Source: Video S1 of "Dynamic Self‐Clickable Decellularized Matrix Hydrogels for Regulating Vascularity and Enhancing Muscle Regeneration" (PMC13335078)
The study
The authors modify decellularized bovine small intestine submucosa with norbornene (dSIS-NB) and crosslink it into hydrogels with light and the photoinitiator LAP, either with an added thiol crosslinker (4-arm PEG-thiol, PEG4SH) or without one ("self-clickable"). They characterise the gels and test them as matrices for endothelial and muscle cells.

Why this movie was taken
It is live-cell tracking of human umbilical vein endothelial cells (HUVECs) tagged with red fluorescent protein and encapsulated in the gels, to compare the two crosslinking schemes. Red marks the cells; the gel itself is not labelled. Left panel: dSIS-NB crosslinked with PEG4SH. Right panel: self-clickable dSIS-NB without PEG4SH. Both gels contain the same dSIS-NB content (1 wt.%) and were crosslinked with 3 mM LAP. The movie opens with a title card. A clock is printed in each panel and reads 96:00 (hours) at the end; the interval between frames is not stated. Scale bars 100 µm.

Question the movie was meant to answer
How do the number, shape and arrangement of the encapsulated endothelial cells change over time in each gel, and do the two gels differ?

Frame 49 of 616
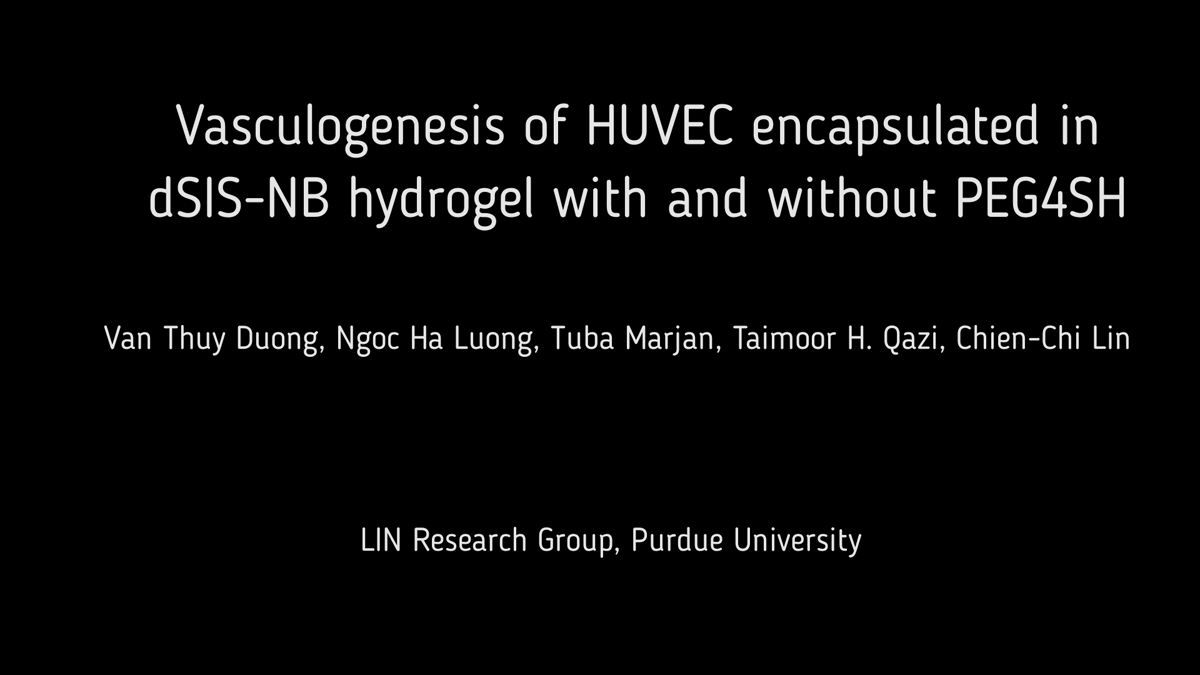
The system is a population of human umbilical vein endothelial cells suspended as single cells inside a hydrogel made from intestinal submucosa matrix. In other collagen-rich gels, such cells bind matrix through integrins, pull on it with actomyosin, and cut paths with membrane-anchored proteases such as MT1-MMP. They then extend protrusions, meet neighbours, join through VE-cadherin and align into cords that may later hollow into tubes, which is vasculogenesis: vessels assembled from dispersed cells rather than sprouted from existing ones. Cells that cannot spread or receive enough adhesion and growth-factor signalling tend to stay round and die.

The experiment holds matrix content at 1 wt.% and varies the crosslinking. PEG4SH adds thiol-norbornene links between matrix chains, whereas the self-clickable gel must crosslink through groups the matrix itself carries. The added links probably make a tighter, stiffer mesh, which could hinder spreading or, alternatively, give a weak gel enough resistance for cells to pull against. RFP reports the cells' position and shape, but not lumens, junctions or the matrix.

No cells are visible yet, only the title card, so their starting state is unknown. Its word "vasculogenesis" states the authors' interpretation, which the cells' behaviour has still to support.

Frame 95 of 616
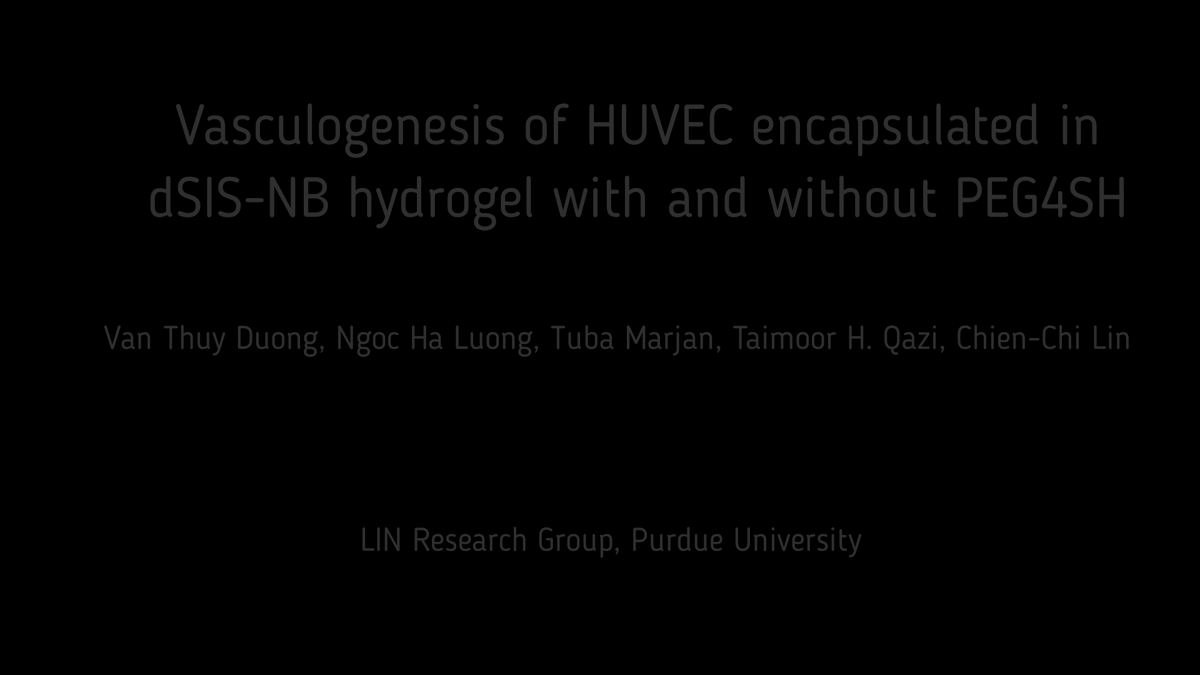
The endothelial cells have still not come into view: the title card is only fading out, so this interval says nothing about their survival, shape or movement in either gel. No experimental time can be assigned to it either, because no panel clock is showing yet.

The first cell frames will matter most as a baseline. Freshly encapsulated HUVECs are usually round, because trypsin and suspension strip away their adhesions, and they have also just been through radical-generating light exposure with LAP. If both gels start with similar numbers of round, scattered cells, later differences can more reasonably be put down to the crosslinking. If one gel already holds fewer or more elongated cells, then seeding, damage during gelation, or a delay before imaging could explain part of any later contrast.

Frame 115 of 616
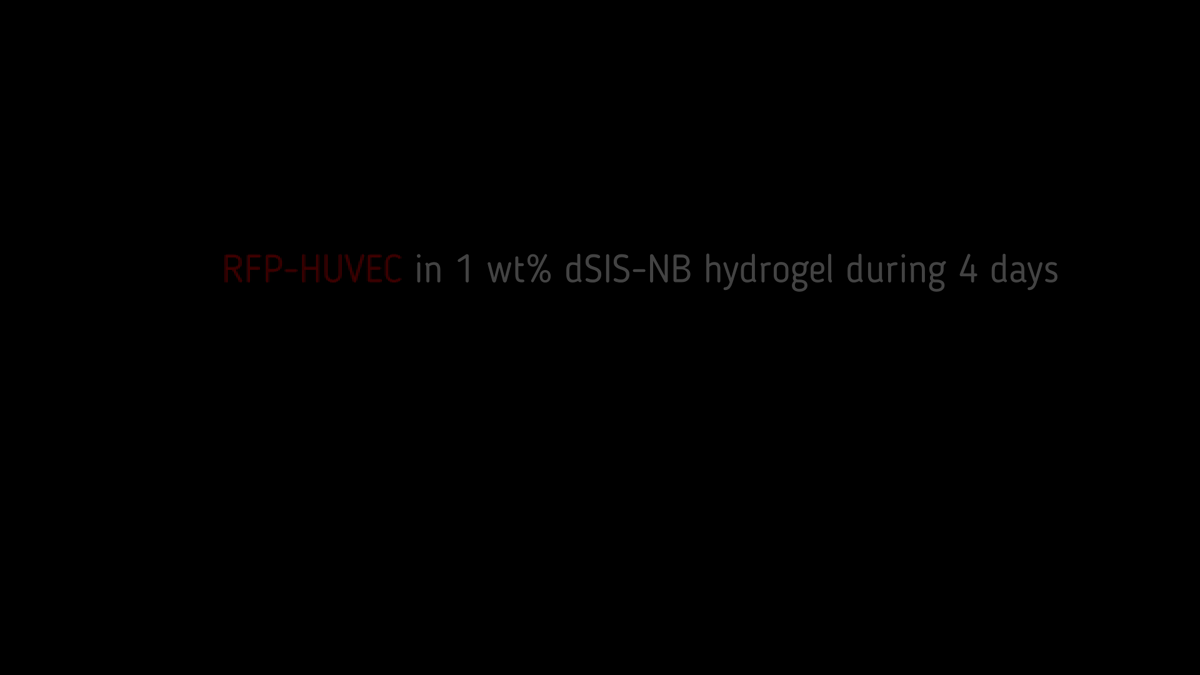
The endothelial cells are still out of sight, so nothing can yet be said about how either gel affects them. A second title card only states that RFP-tagged HUVECs are followed in 1 wt.% dSIS-NB over 4 days, which fits the 96-hour clock given in the background.

That window shapes what the cells could show. In other permissive collagen and fibrin gels, endothelial cells usually put out protrusions within hours, and join into cords over one to a few days. Four days is therefore long enough to tell early spreading from later network assembly, and to see whether early connections last or regress. It is probably too short to judge vessel maturation, which generally takes longer and often needs supporting mural or stromal cells. Cell number will also need care, since division, death and cells moving out of the imaged depth can all change the RFP count.

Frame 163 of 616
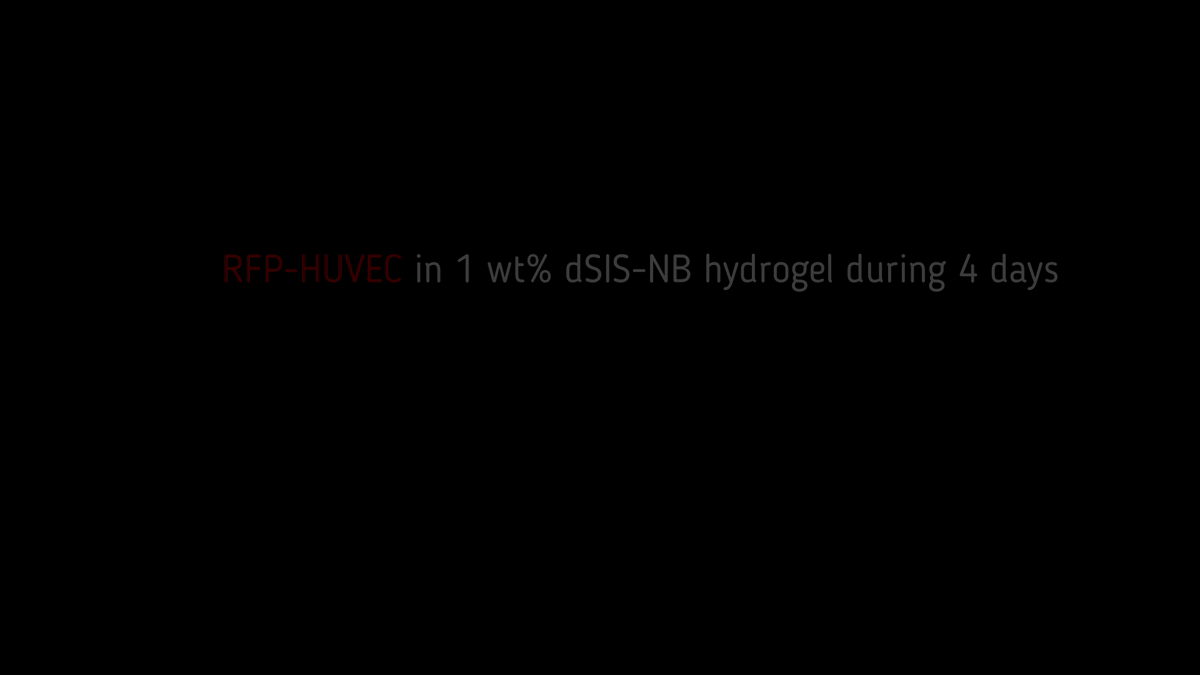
The endothelial cells are still not shown: the second title card only brightens and fades, with no panel or clock, so this interval adds nothing about their number, shape or arrangement in either gel.

One point is worth fixing before they appear. The card names a single matrix, 1 wt.% dSIS-NB, so both populations should meet a similar amount of collagen and other adhesive ligand. Equal ligand does not mean equal resistance, though. Cells in the PEG4SH gel must probably cut or push through more links, and PEG itself offers integrins nothing to bind and is not a protease substrate, although the matrix chains it joins can still be cleaved. If crosslinking limits the cells, I would expect those in the PEG4SH gel to stay round longer; if a lack of mechanical support limits them, the self-clickable gel should do worse. The movie has yet to test either guess.

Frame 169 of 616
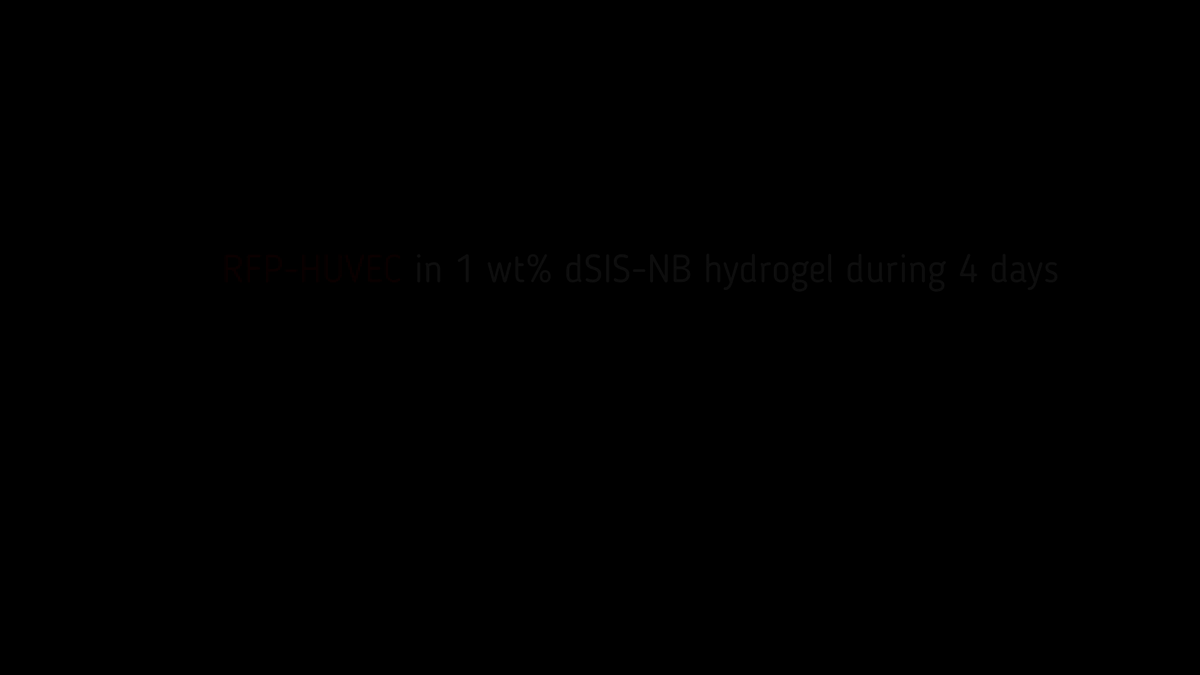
The endothelial cells remain out of view while the second title card fades almost to black. No cell or panel clock can be read, so neither gel has yet provided a baseline for cell number, shape or arrangement. The darkness is an editing fade and does not mean that RFP was lost or that cells died.

When the cells appear, RFP will be most informative alongside shape. A rounded cell that keeps its signal could be alive but unable to spread, whereas one that breaks into fragments or loses its signal has more probably died, though drifting out of focus could also dim it.

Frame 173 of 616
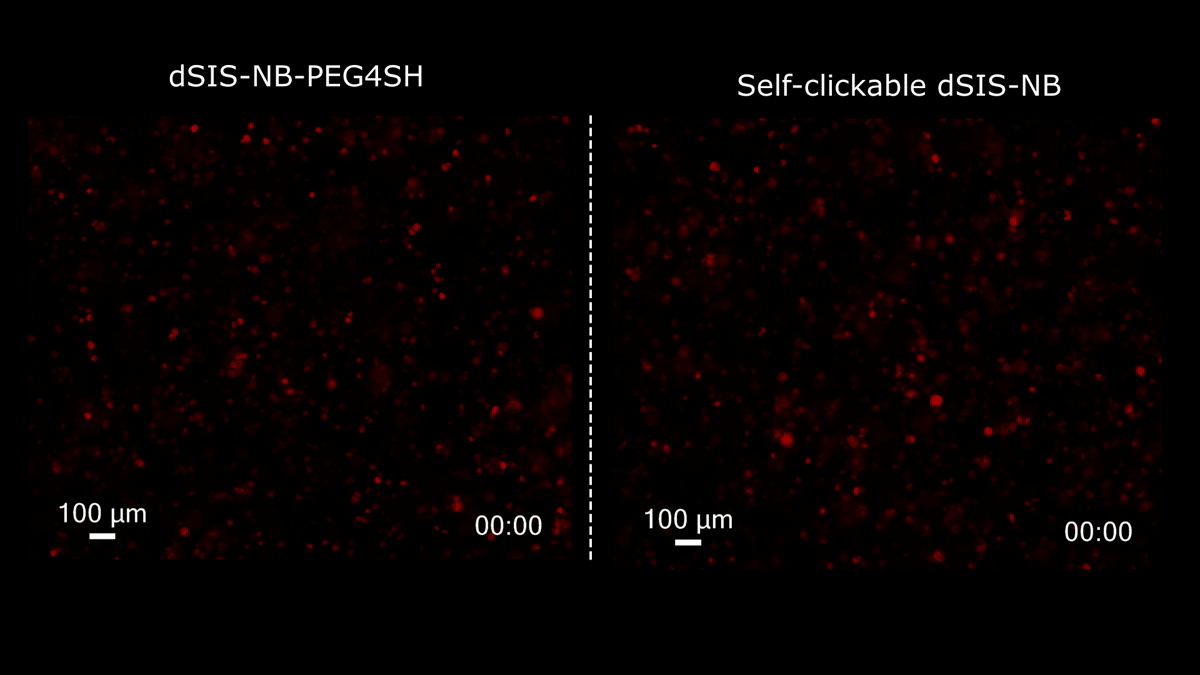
The endothelial cells begin in the same state in both gels: at 00:00 nearly all are round, separate and scattered, with no obvious protrusions or cords. This is the shape expected of cells that have just lost their adhesions in suspension and have not yet rebuilt integrin contacts and tension on the matrix. Sharp cells lie among blurred, dimmer ones, which fits cells held at different depths, so dimness here need not mean poor health.

A few cells in each gel touch in pairs or small clumps, and some larger bright bodies are probably aggregates left from incomplete dissociation. Such contacts could seed later connections, but they are not evidence of assembly.

Density looks broadly similar by eye, so the baseline shows no obvious seeding difference. Later divergence can therefore be linked more reasonably to crosslinking, although round RFP-positive cells may include some already damaged by the light and LAP.

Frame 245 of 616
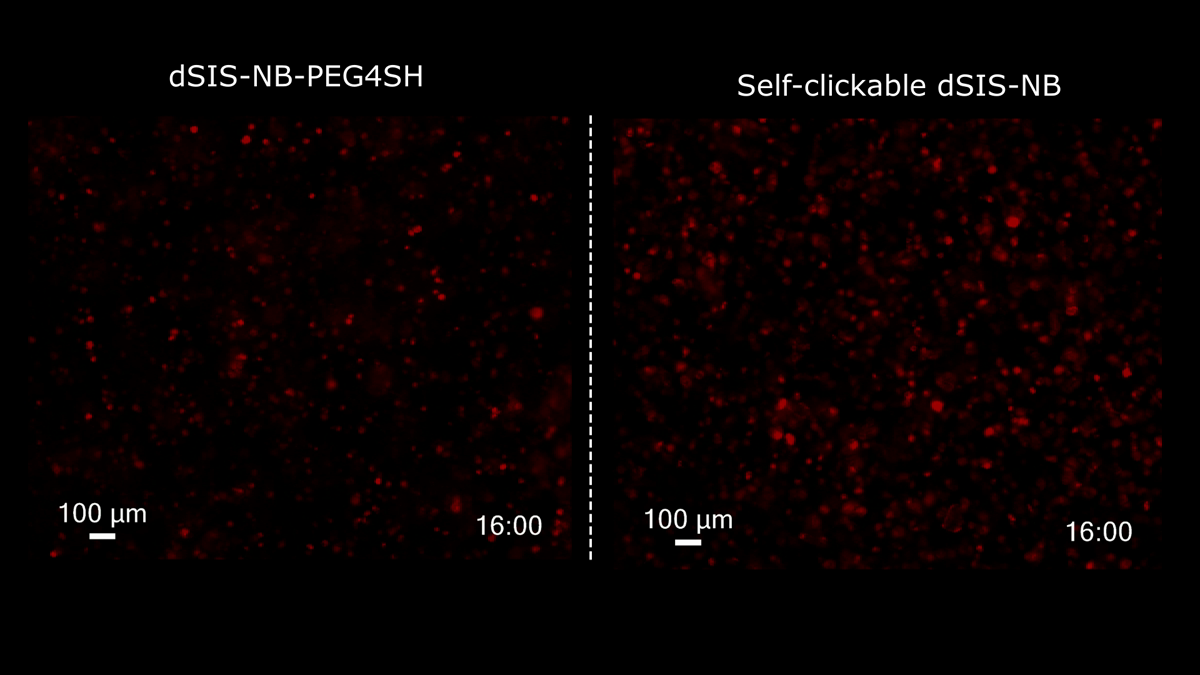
The endothelial cells in both gels stay mostly round through 16 h, with no clear spreading or cords, so neither matrix has yet supported visible assembly. In the PEG4SH gel, almost nine in ten distinct cells and clusters are still within about 15 µm of where they started, and their number is unchanged. The mesh is holding them and they are not migrating appreciably, though they could be alive and still rebuilding adhesions or cutting matrix at a scale RFP cannot show. Their dimming is modest and comes and goes, so it is weak evidence of death.

In the self-clickable gel, RFP covers about two-thirds more area within the first 2 h, mostly as blurred bodies, and the number of distinct round cells then climbs more slowly to roughly one and a half times the start by 16 h as many of these sharpen. The early step is too fast for division; gel swelling or settling, or a focus change, probably brought cells already present toward the imaged depth, and division could add at most part of the later rise. The largest bodies stay nearly in place while some smaller ones shift, which could be early motility or movement of a soft gel. The two gels showed almost equal numbers of distinct cells at 0 h, but cells hidden by depth mean the true densities may differ.

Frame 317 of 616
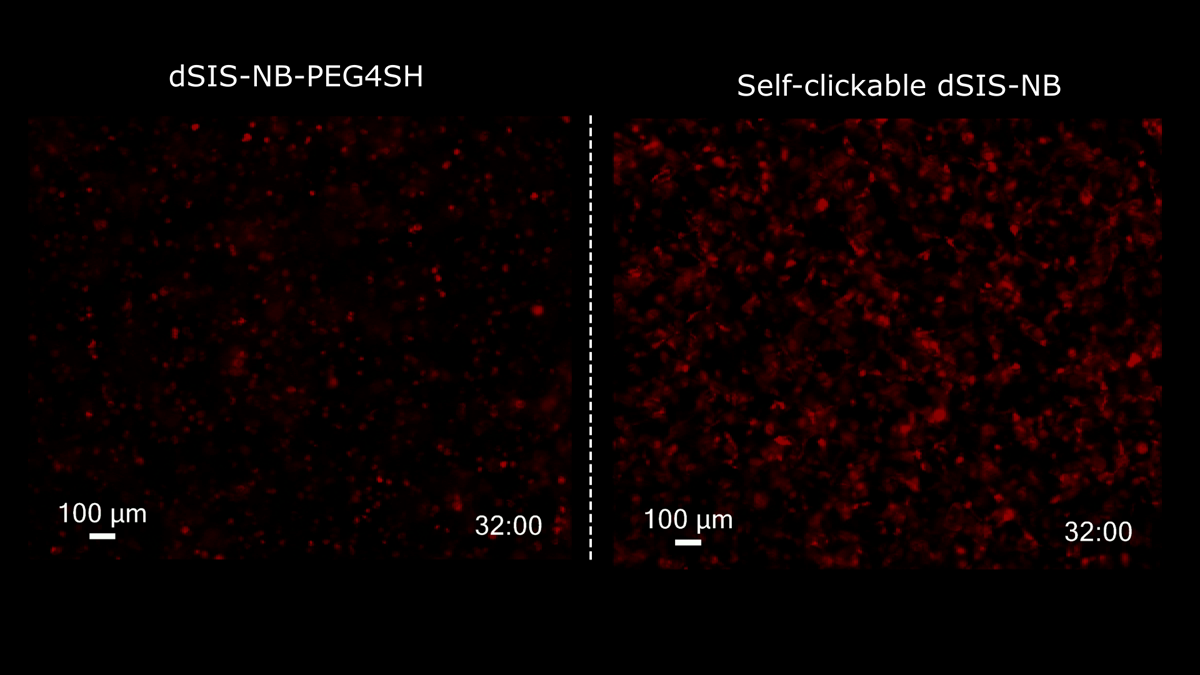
The endothelial cells in the self-clickable gel have begun to spread, while those in the PEG4SH gel have not. Through 20 h most self-clickable cells are still round; short elongated cells appear around 24-26 h, and by 32 h many are irregular or drawn out, with some forming streaks and touching patches. Large bodies stay nearly in place while their neighbours change shape, so gel drift alone cannot explain this. Probably integrin adhesion, actin-driven protrusion and local proteolysis have now opened room in the matrix. RFP also covers more area, consistent with spreading, though division or focus could contribute. The patches may be early cords or merely overlapping cells at different depths.

PEG4SH cells remain round and almost stationary, and keep their RFP. This favours crosslinking as the restraint over a lack of mechanical support. However, they could be injured, and the more crowded self-clickable cells may help one another through contacts and secreted factors.

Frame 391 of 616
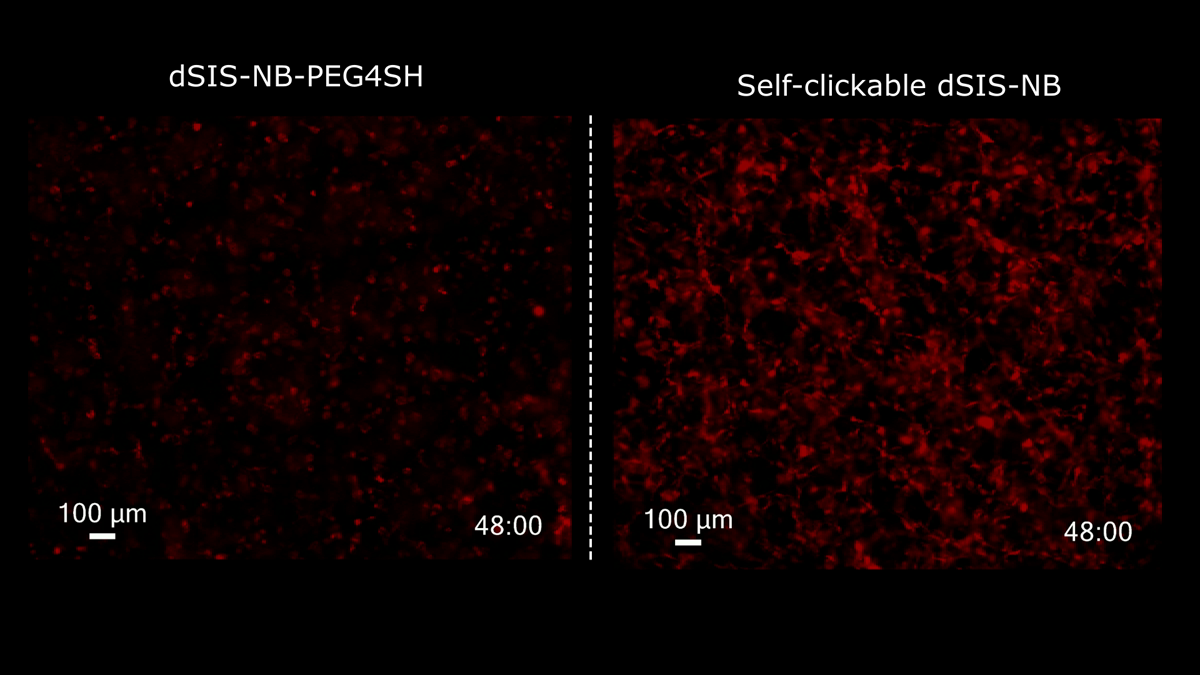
The endothelial cells in the self-clickable gel are moving from individual spreading toward multicellular organisation. Between about 36 and 48 h more of them become slender or branched, and many line up into short, touching chains around cell-poor spaces. Neighbouring cells also shift by different amounts, so they are probably migrating or pulling the gel locally, with actomyosin traction and matrix cleavage clearing paths between them. This strengthens the case for early cords over chance overlap, but the network is patchy, many cells remain rounded, and RFP cannot show VE-cadherin junctions or lumens.

In the PEG4SH gel most cells stay round and separate, but from about 40 h a few elongated cells appear, clearest by 48 h. Some bodies have also left their earlier places, so the cells there are starting to move as well as change shape. My earlier reading of no spreading there now needs softening: the tighter mesh probably delays spreading rather than preventing it, and at least some cells are viable. Lower visible density, giving fewer neighbours to contact, could also contribute.

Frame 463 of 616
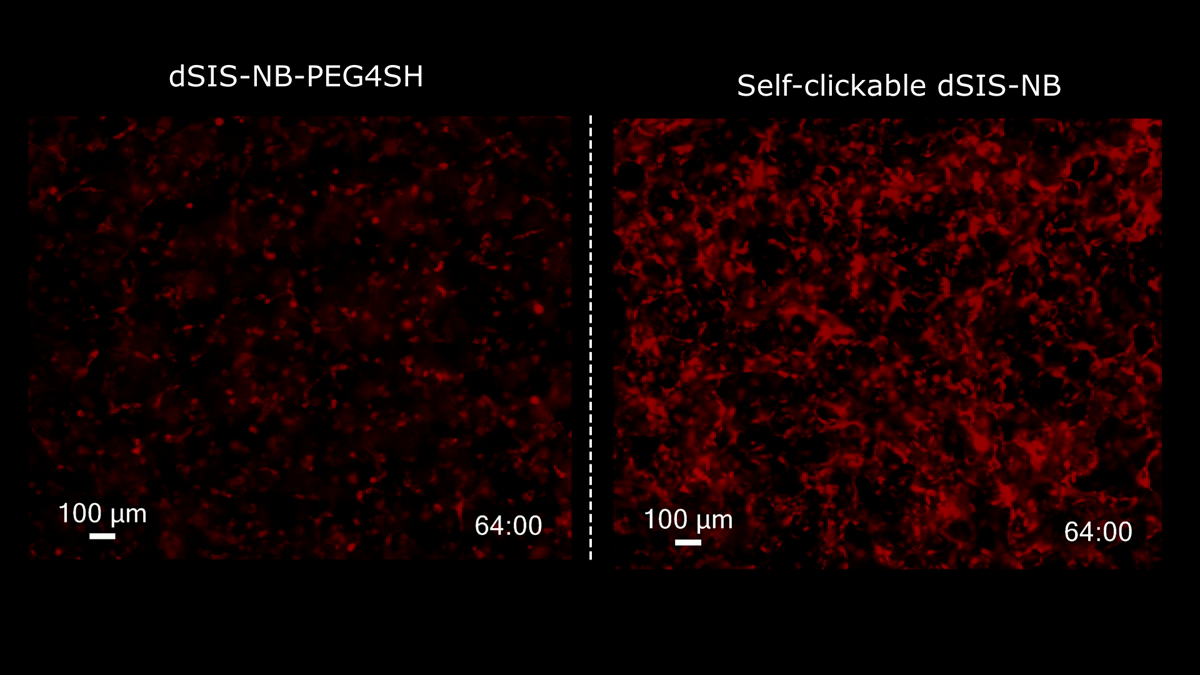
The endothelial cells in the self-clickable gel are consolidating their short chains into longer, branching cords. By 60-64 h curved strands several cells long join broader patches and border rounded cell-poor spaces, many roughly 100 µm across. In other gels, this pattern arises as cells pull matrix and neighbours together, align along the tensed fibres and follow paths already cut by proteases; that is probably happening here. The spaces are more likely gaps between cords than lumens, which RFP alone cannot identify. Turnover of the fine pattern stays fast throughout, with cell positions at 48 and 64 h matching no better than chance, so individual cells cannot be followed and a focus shift or gel movement may add to the apparent remodelling. Many small round bodies persist between the cords, either unspread cells or debris from dead ones.

In the PEG4SH gel, more cells become elongated and a few short chains appear by 64 h, while most stay round. Only about half of the distinct bodies are still within 15 µm of their 48 h positions, fewer than in earlier intervals of the same length, so motility is rising along with spreading. Their RFP also covers more area and distinct bodies become somewhat more numerous, which argues against widespread death. This supports delayed rather than blocked spreading, although the sparser visible population still offers fewer partners.

